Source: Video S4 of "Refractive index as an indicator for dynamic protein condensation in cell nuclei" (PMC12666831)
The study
The authors express synthetic ferritin-based protein systems in cultured human cells (U2-OS or HFF-1; the line is not stated for this movie) and compare wide-field fluorescence with label-free holographic RI maps of the same living cells.

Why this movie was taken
It examines the two-component Corelet system at a low ferritin:FUS plasmid ratio (1:8). Ferritin cores carry iLID and mCherry; the disordered FUS domain carries EGFP and SspB. Blue light (470 nm) makes iLID and SspB bind. Left panel: ferritin-mCherry (red). Middle: FUS-GFP (green). Right: RI in a blue-to-red colour scale, red being highest. Nucleoli are refractive and dark in fluorescence; highly refractive features in the cytoplasm are lipid droplets. Images were recorded every 30 s, with 60-s and 210-s blue-light periods; frames with saturated fluorescence mark these periods. Fluorescence is a single focal plane with limited 8-bit range. Scale bar 10 µm.

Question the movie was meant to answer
How do the two fluorescence signals and the RI map behave before, during and after blue light, and do they agree?

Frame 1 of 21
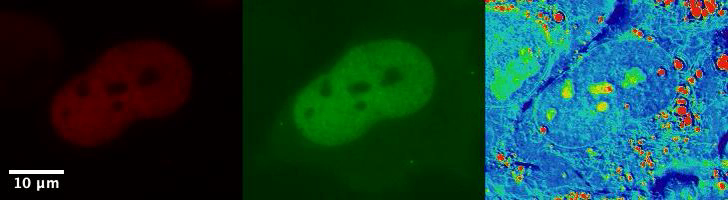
The nucleus holds both halves of the Corelet system in a dispersed state, with no condensates resolved. Ferritin-mCherry and FUS-GFP each fill the nucleoplasm almost evenly, with FUS-GFP also giving a faint signal outside the nucleus. Five or so nucleoli exclude both proteins, yet they stand out in the RI map because they are dense in protein and RNA. The surrounding nucleoplasm is optically dilute, no more refractive than much of the cytoplasm, where very refractive lipid droplets crowd beside the nucleus. A neighbouring cell contains only weak ferritin-mCherry, as expected when plasmid uptake varies.

Each ferritin core is built from 24 subunits. In the dark, iLID hides its SspB-binding peptide; blue light exposes it, so a core can capture many FUS chains. These disordered chains attract one another weakly, and clustering them on a core can push the mixture past its threshold for phase separation. With a 1:8 plasmid ratio, FUS is probably abundant per core, favouring high occupancy. In the dark iLID refolds, and other Corelet work shows condensates dissolving within minutes.

The experiment asks whether both components condense and disperse together, and whether those condensates hold enough extra mass to register in RI.

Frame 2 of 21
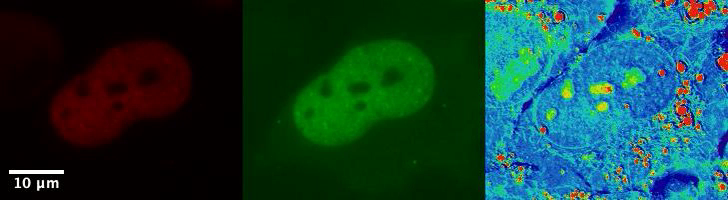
The Corelet components may be starting to cluster. Ferritin-mCherry and FUS-GFP both look slightly grainier across the nucleoplasm, and FUS-GFP shows a few pinpoint spots, though these are close to the limit of detection. No saturated blue-light frame has appeared yet. If the grain persists, the light used to excite GFP is a likely cause: iLID absorbs in the same band, so each exposure could load some FUS onto ferritin cores. Small focus or noise changes could also explain it.

The RI map shows no matching dense spots in the nucleoplasm, so any early clusters are too small or too dilute to stand out from chromatin's own texture. The nucleoli keep their shape, place and high RI, and both proteins remain excluded from them.

Outside the nucleus, lipid droplets have shifted and regrouped beside the envelope, probably through motor transport and cytoplasmic jostling. This is ordinary traffic that needs no Corelet activation.

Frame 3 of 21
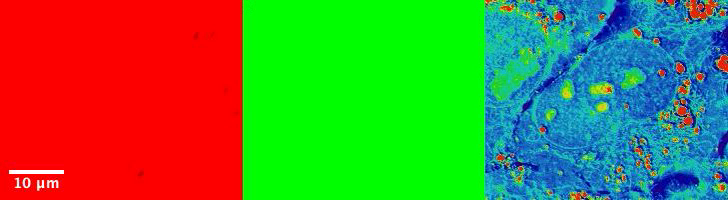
The blue-light period has begun, so iLID on the ferritin cores should now be exposing its SspB-binding peptide and capturing FUS chains. In other Corelet work this switch takes seconds, with condensates appearing within seconds to minutes. The light saturates both fluorescence channels, so neither ferritin-mCherry nor FUS-GFP can show whether clusters have formed. Only the RI map can report on the nucleus here.

That map shows no new dense bodies: the nucleoplasm keeps its fine, low-contrast texture, and the nucleoli hold their shape, place and high RI. RI rises roughly in proportion to local dry mass, and binding only regroups proteins already in the nucleus. A condensate would therefore have to concentrate them well above its surroundings, over a resolvable size, to stand out. Either condensation has barely begun, or the clusters are too small or too close to chromatin in density to show. Fluorescence after the light will help separate these.

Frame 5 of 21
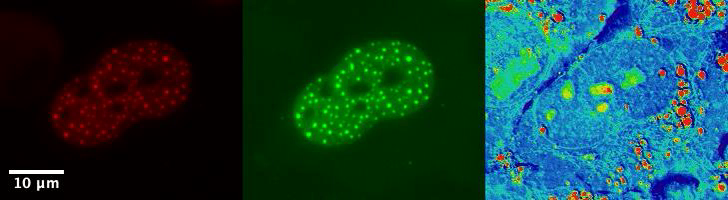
Corelet condensates have formed throughout the nucleoplasm. As the 60-s light period ends, ferritin-mCherry and FUS-GFP share roughly a hundred small puncta at matching positions, as expected if light-exposed iLID loads FUS onto the cores and the loaded cores then condense together. The many scattered, mostly submicron droplets suggest rapid nucleation at many sites, with chromatin probably limiting their fusion. Both proteins also remain between the puncta as a dilute phase, and the nucleoli still exclude them. Mean nuclear FUS-GFP is slightly higher and its cytoplasmic haze weaker, so newly opened cores may also be drawing FUS in from the cytoplasm. The neighbour's weak ferritin-mCherry stays diffuse, consistent with a need for FUS, though its core level is also low.

The RI map responds, but barely. No single spot stands out from chromatin texture, yet over the last 60 s about three quarters of the well-resolved puncta sites are more refractive than before the light, far more consistently than displaced positions. The condensates therefore carry some excess dry mass, but little: FUS-rich droplets can be loose and hydrated, and may displace chromatin of similar density. Nuclear speckles show no RI contrast at all in U2OS cells (PMC10140143). Small size would blur any contrast further.

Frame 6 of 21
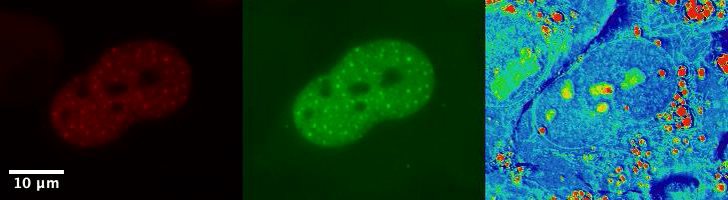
With the blue light off, the Corelet condensates are dissolving, and most of the loss happens within this 30-s interval. FUS-GFP puncta fade or vanish while the nucleoplasm between them brightens, so FUS is returning to the dilute phase; bleaching alone would not raise that background. Ferritin-mCherry puncta weaken too, so both components are dispersing: about a fifth of the punctate FUS-GFP contrast and under a third of ferritin-mCherry's remain, so cores may lag slightly.

iLID is probably refolding in the dark and releasing SspB, a switch that takes tens of seconds in other work. As each core loses FUS chains, its valence drops below what phase separation needs. The survivors sit where the brightest condensates were, so they look like shrinking remnants, with larger droplets taking longest to empty. Such quick reversal suggests the droplets stayed liquid-like rather than hardening.

The weak RI excess at the puncta sites also falls back to the level before the light, while the nucleoli persist. RI thus follows this dissolution. If RI fell in proportion to fluorescence, the remnants' share would be too small to separate from the map's texture, so their absence from RI is expected.

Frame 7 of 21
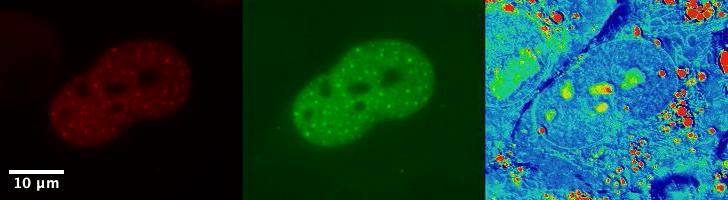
Condensate dissolution has slowed sharply: many small puncta survive another 30 s in the dark. FUS-GFP still marks them across the nucleoplasm, many at the same sites as before, and ferritin-mCherry shows weaker matching spots, so the remnants still hold both components. Frame 6's account of rapid, liquid-like reversal therefore fits only the material already lost. The remaining cores may be releasing FUS more slowly, or each GFP exposure may be reactivating some iLID and holding part of the system near its phase threshold. The faint dark-state grain in frame 2 would fit the second idea, but one interval cannot decide.

The RI map has no detectable counterpart to these remnants, while the nucleoli are unchanged. That does not show that they lack dry mass. The full set of condensates barely registered under light, and what remains has only about a fifth of that fluorescence contrast, so a proportional RI signal would be lost in chromatin texture. Beside the nucleus, small lipid droplets reshuffle around two large ones that stay nearly in place; lipid is so refractive that even small droplets show easily.

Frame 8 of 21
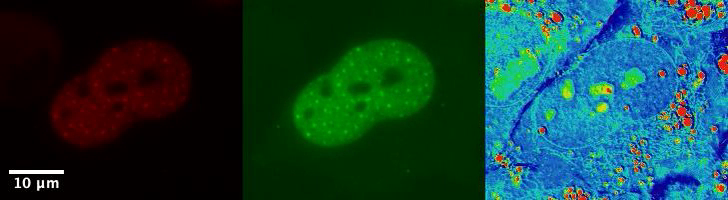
Condensate dissolution continues, but only slowly. The FUS-GFP puncta look slightly fainter and a few of the weakest drop toward the nucleoplasmic level, while ferritin-mCherry still gives faint matching spots, so FUS and cores are still leaving together. Many remnants keep their places between the nucleoli. They appear to be losing material where they sit, with no clear fusion or growth of larger droplets at the expense of small ones. Chromatin probably confines them.

This slow decline does not settle why the remnants persist. It argues against a fully arrested state, but both slow FUS release and partial iLID reactivation by each GFP exposure could still stretch out the tail. A small part of the fading could also be bleaching or focus drift.

The RI map again shows no nucleoplasmic change as the puncta weaken, and the nucleoli hold steady. Only small lipid droplets shift noticeably, continuing their ordinary cytoplasmic traffic.

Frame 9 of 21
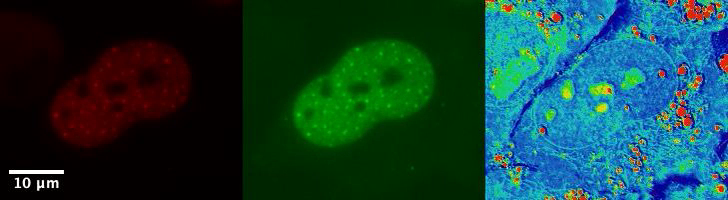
Condensate dissolution has nearly stalled. The FUS-GFP puncta stay about as distinct as 30 s ago, at largely the same sites, and ferritin-mCherry still marks many of them faintly, so the remnants keep both components. The losses have become smaller with each interval in the dark, in both proteins together, so this looks like the end of a decelerating decay.

A plateau after the fast early loss leans toward a balance: iLID refolds between images, and each GFP exposure probably reactivates enough of it to keep some cores loaded with FUS. Droplets that already exist can persist at an activation level too low to nucleate many new ones, which would explain why the nucleus was smoother before the blue light. A slowly exchanging, partly hardened fraction remains possible.

Across the four dark frames together, RI at the puncta sites is indistinguishable from its level before the light, and the nucleoli are steady. Such weak remnants could hide below the map's noise. Small lipid droplets keep shuffling around the two large, nearly stationary ones.

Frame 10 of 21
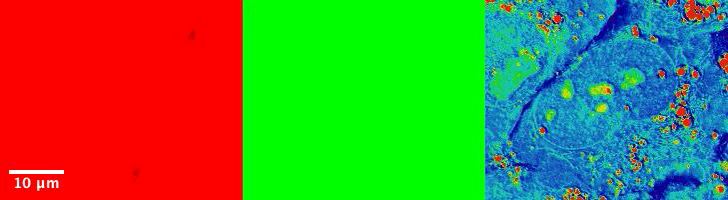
The second, longer blue-light period has begun, so iLID on the ferritin cores should again be exposing its SspB-binding peptide and recapturing FUS. This time the nucleus does not start smooth. It still held remnant puncta 30 s ago, so reloaded cores may join existing droplets as well as nucleate new ones. The light saturates both ferritin-mCherry and FUS-GFP, so fluorescence cannot tell which.

The RI map may already hint at regrowth. No single new body stands out, but the sites that held puncta after the first light are on average slightly more refractive than in the dark, close to the limit of detection. The nucleoli keep their shape and high RI. One small refractive spot within the nuclear outline was already there before this light period; its dark rim resembles that of lipid droplets, so it probably lies above or below the nucleus.

Beside the nucleus, small lipid droplets have regrouped again, in ordinary traffic.

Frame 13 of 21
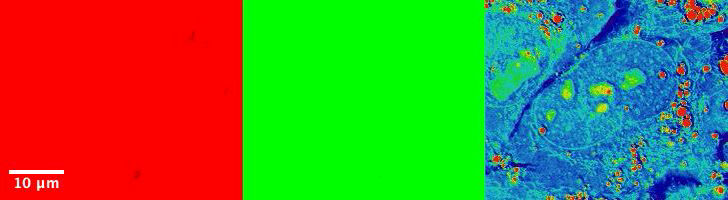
The Corelet condensates are reforming and probably growing under sustained blue light, and individual ones now begin to show in RI. Over these 90 s, the nucleoplasm takes on a faintly spotted texture: small, rounded, slightly more refractive dots grow more distinct between the nucleoli, most visibly in the lobe nearest the large lipid droplets. RI again rises at most of the sites that held fluorescent puncta after the first light, having been flat there in the dark. The neighbouring cell's map does not become more textured, which argues against a general focus change. The dots are therefore most likely condensates rather than fixed chromatin texture.

Steady light should keep iLID open, letting cores hold more FUS and droplets gather more material than the 60-s period allowed. Regrowth at earlier sites fits remnants serving as seeds, or chromatin pockets that favour condensation. The dots remain far less refractive than nucleoli, fitting loose, hydrated droplets with only modest excess dry mass. Ferritin-mCherry and FUS-GFP are saturated, so a spot-by-spot match must wait. The nucleoli themselves stay unchanged.

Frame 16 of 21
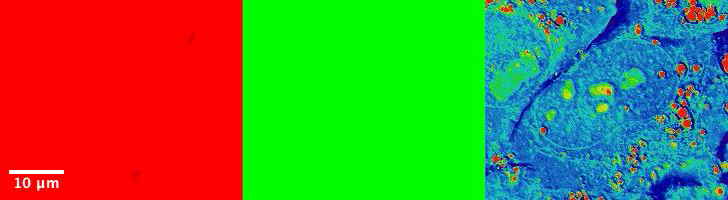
The Corelet system appears to be approaching a steady state under sustained blue light. The refractive dots between the nucleoli persist through these 90 s, most visibly toward the large lipid droplets, and the nucleoplasm's overall spottiness gains little after frame 13. RI at the sites of the first light's puncta also stays raised at about its earlier light level. A passing focus change would not last this long, and a fixed chromatin pattern should also have shown in the dark frames, where the dots were absent, so the condensate reading is now much the stronger.

Most available FUS and loaded cores have probably already partitioned between droplets and dilute phase. Further growth would then need fusion or slow coarsening, which chromatin tends to restrain in other Corelet work. The dots remain far below nucleolar RI, so any excess dry mass is modest.

Ferritin-mCherry and FUS-GFP are still saturated. The 210-s light period should be about to end, so the next unsaturated frames can test whether puncta match the dots. Nucleoli hold steady while small lipid droplets keep regrouping.

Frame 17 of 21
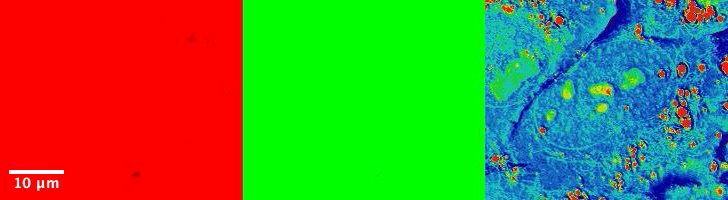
The Corelet system stays close to its light-driven steady state. The same kind of faint refractive dots still speckles the nucleoplasm between the nucleoli, with no clear gain in size or contrast over these 30 s. Cores and FUS are probably exchanging between droplets and dilute phase at balanced rates, with little net mass moving into the dense phase. This steadiness alone does not identify the dots; their absence in the dark before this light period is what favours condensates over fixed chromatin.

Frame 16 expected the light to end about now, but ferritin-mCherry and FUS-GFP are still saturated, so iLID should still be open and the fluorescence test must wait.

The nucleoli remain unchanged. Outside the nucleus, a tight group of small lipid droplets loosens and others shift by about their own width around the two large, nearly stationary ones. This is the same cytoplasmic traffic seen in the dark, so it does not report on Corelet activation.

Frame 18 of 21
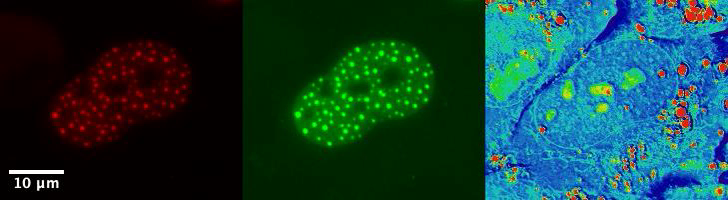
The longer blue-light period has left the nucleus full of brighter Corelet condensates. With fluorescence readable again, FUS-GFP and ferritin-mCherry mark about a hundred matching round puncta throughout the nucleoplasm and along its edge. They are about as many as after the 60-s period and only slightly wider if at all, roughly 0.7–0.9 µm across including blur, but they hold about a third more punctate FUS-GFP, a minimum because the brightest are clipped. More time with iLID open has probably let droplets collect more FUS-loaded cores, though some may have fused unseen during saturation. They remain numerous and separate, consistent with chromatin restraining coarsening. The nucleoli still exclude both proteins, and the neighbour's weak ferritin-mCherry stays diffuse.

The RI dots now match the puncta: nearly nine in ten well-separated sites are more refractive than in the earlier dark frames, and the match is lost when the maps are displaced by about a micron. Frame 13's condensate reading is confirmed. The two methods agree on position, but not on strength. The dots stay close to chromatin texture and far below nucleoli, so the condensates hold only slightly more dry mass than their surroundings. Dissolution in the dark is the next test.

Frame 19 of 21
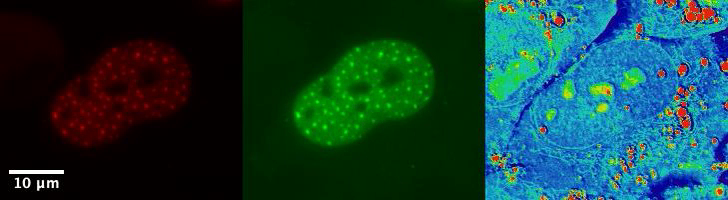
The Corelet condensates are dissolving in the dark again, and FUS is flowing back into the nucleoplasm. Within 30 s the FUS-GFP puncta shrink and dim while the dilute phase between them brightens, so the nucleoli now stand out as sharper voids. Ferritin-mCherry puncta weaken at the same sites and their surroundings brighten modestly, so cores are probably leaving as iLID refolds and they lose the FUS chains that held them together. More puncta survive than after the same interval following the 60-s light, as expected if these fuller droplets have more material to release. This fast loss shows that the longer activation did not harden most of the material.

In RI, most of the nucleoplasmic dots disappear in this interval, also toward the large lipid droplets. About a quarter of their excess remains, while roughly two fifths of the ferritin-mCherry contrast does, so RI may be clearing somewhat ahead of fluorescence, though one frame's noise could cover that difference. Dots that matched puncta under light and fade with them are condensates, which settles frame 13's reading. Nucleoli hold steady.

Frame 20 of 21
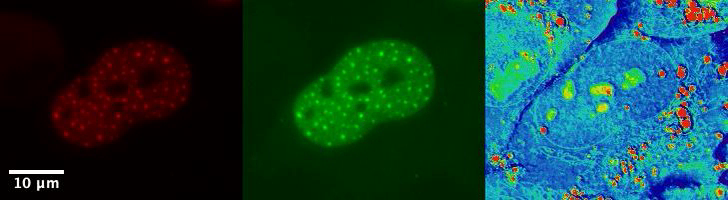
Condensate dissolution has slowed sharply after its fast first 30 s, repeating the two-phase course seen after the 60-s light. FUS-GFP puncta persist at mostly the same sites between the nucleoli, only slightly weaker than before, and the nucleoplasm around them brightens no further. Ferritin-mCherry is slightly weaker but still marks matching spots, so cores and FUS remain together. A similar tail after both light doses suggests that longer activation did not create it. Continued low-level iLID reactivation by each GFP exposure could explain that, though a slowly releasing fraction remains possible.

In RI, the nucleoplasm between the nucleoli stays smooth. Whatever excess remains at the puncta sites is within the map's noise, although the puncta themselves are plainly visible in fluorescence. The two methods now differ: fluorescence, a specific label on a dark background, still reveals sparse remnants that RI cannot separate from chromatin. Nucleoli hold steady, while small lipid droplets regroup around the two large ones.

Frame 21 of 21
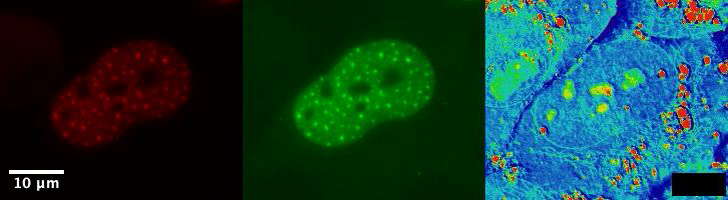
The Corelet condensates are still dissolving slowly as the recording ends. Several FUS-GFP puncta are smaller or fainter than 30 s ago, while the nucleoplasm between them stays bright and the nucleoli remain clear voids. Ferritin-mCherry puncta also weaken at the same sites, so cores and FUS probably continue to leave together as iLID releases SspB. Frame 20's near-pause therefore looks more like a slow tail than a true stop. About a third of the ferritin-mCherry contrast present under light survives, so complete reversal is not shown, and reactivation by GFP exposures remains a possible reason.

In RI, no excess is left at the puncta sites: the nucleoplasm is as smooth there as before any light. Over the three dark frames together, RI has lost proportionally more than ferritin-mCherry, which probably means that the remnants hold too little extra dry mass to register. Overall, the two fluorescent components agree closely. RI reports nucleoli and lipid droplets strongly and the condensates weakly, at the same places and times while the light is on; after the light, RI clears while fluorescence lingers.

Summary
Each ferritin core carries light-switchable binding sites for disordered FUS chains. Blue light opens iLID, FUS loads onto the cores, and loaded cores attract one another into droplets; iLID refolds in the dark and releases them. Counting from frame 1, both proteins began nearly even across the nucleoplasm and excluded from nucleoli. The first light period (about 60–120 s) left roughly a hundred small puncta shared by ferritin-mCherry and FUS-GFP. Most of their loss came within 30 s of darkness, but remnants persisted to 240 s. The second period (about 270–480 s) produced similarly many but brighter puncta, seen at 510 s. These also dimmed quickly at first, then slowly, and many remained at 600 s. Saturation hid their assembly from fluorescence, but RI showed part of it: RI rose very slightly at puncta sites in the first period, and visible dots grew during the second, levelled off, matched the puncta at 510 s and had largely gone by 540 s. Nucleoli stayed strong and steady in RI. Lipid droplets shuffled throughout, independently of the light.

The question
The movie answers this well. The two fluorescence signals clearly agree: both are dispersed before light (frame 1), share puncta after it (5, 18), and weaken together in the dark (6–9, 19–21). RI agrees with them in place and in its response to light, but only weakly. At frames 4–5 the match shows only when many sites are averaged; by 16–18 nearly nine in ten puncta sites are more refractive than in the earlier dark frames. The methods disagree in the dark, where fluorescent remnants persist but RI returns to its starting level. After the first light that may simply be limited sensitivity; after the second, RI lost proportionally more than ferritin-mCherry. The condensates probably hold only slightly more dry mass than the surrounding nucleoplasm, far less than nucleoli.

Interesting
1. Remnants outlast the fast dissolution, after both light doses, in fluorescence but not in RI. GFP excitation may keep reactivating iLID, or some cores may release FUS slowly. The two-phase course is fairly certain, its cause is not. Following ferritin-mCherry alone, without GFP exposures, would separate these.

2. Nuclear FUS-GFP rises by roughly a tenth from start to first light and stays up, while its cytoplasmic haze weakens; nuclear ferritin-mCherry hardly changes. Nuclear cores may retain FUS drawn from the cytoplasm. Confidence is moderate, because display scaling or focus could contribute. Unscaled nuclear and cytoplasmic intensities, with a binding-dead SspB control, would test it.

3. About half of the puncta at 600 s lie near sites occupied at 150 s, several times more than chance. Surviving remnants may seed regrowth, or chromatin may provide favoured pockets. The reuse is fairly certain, its cause is not. Full dissolution before reactivation, with a chromatin label, would distinguish them.

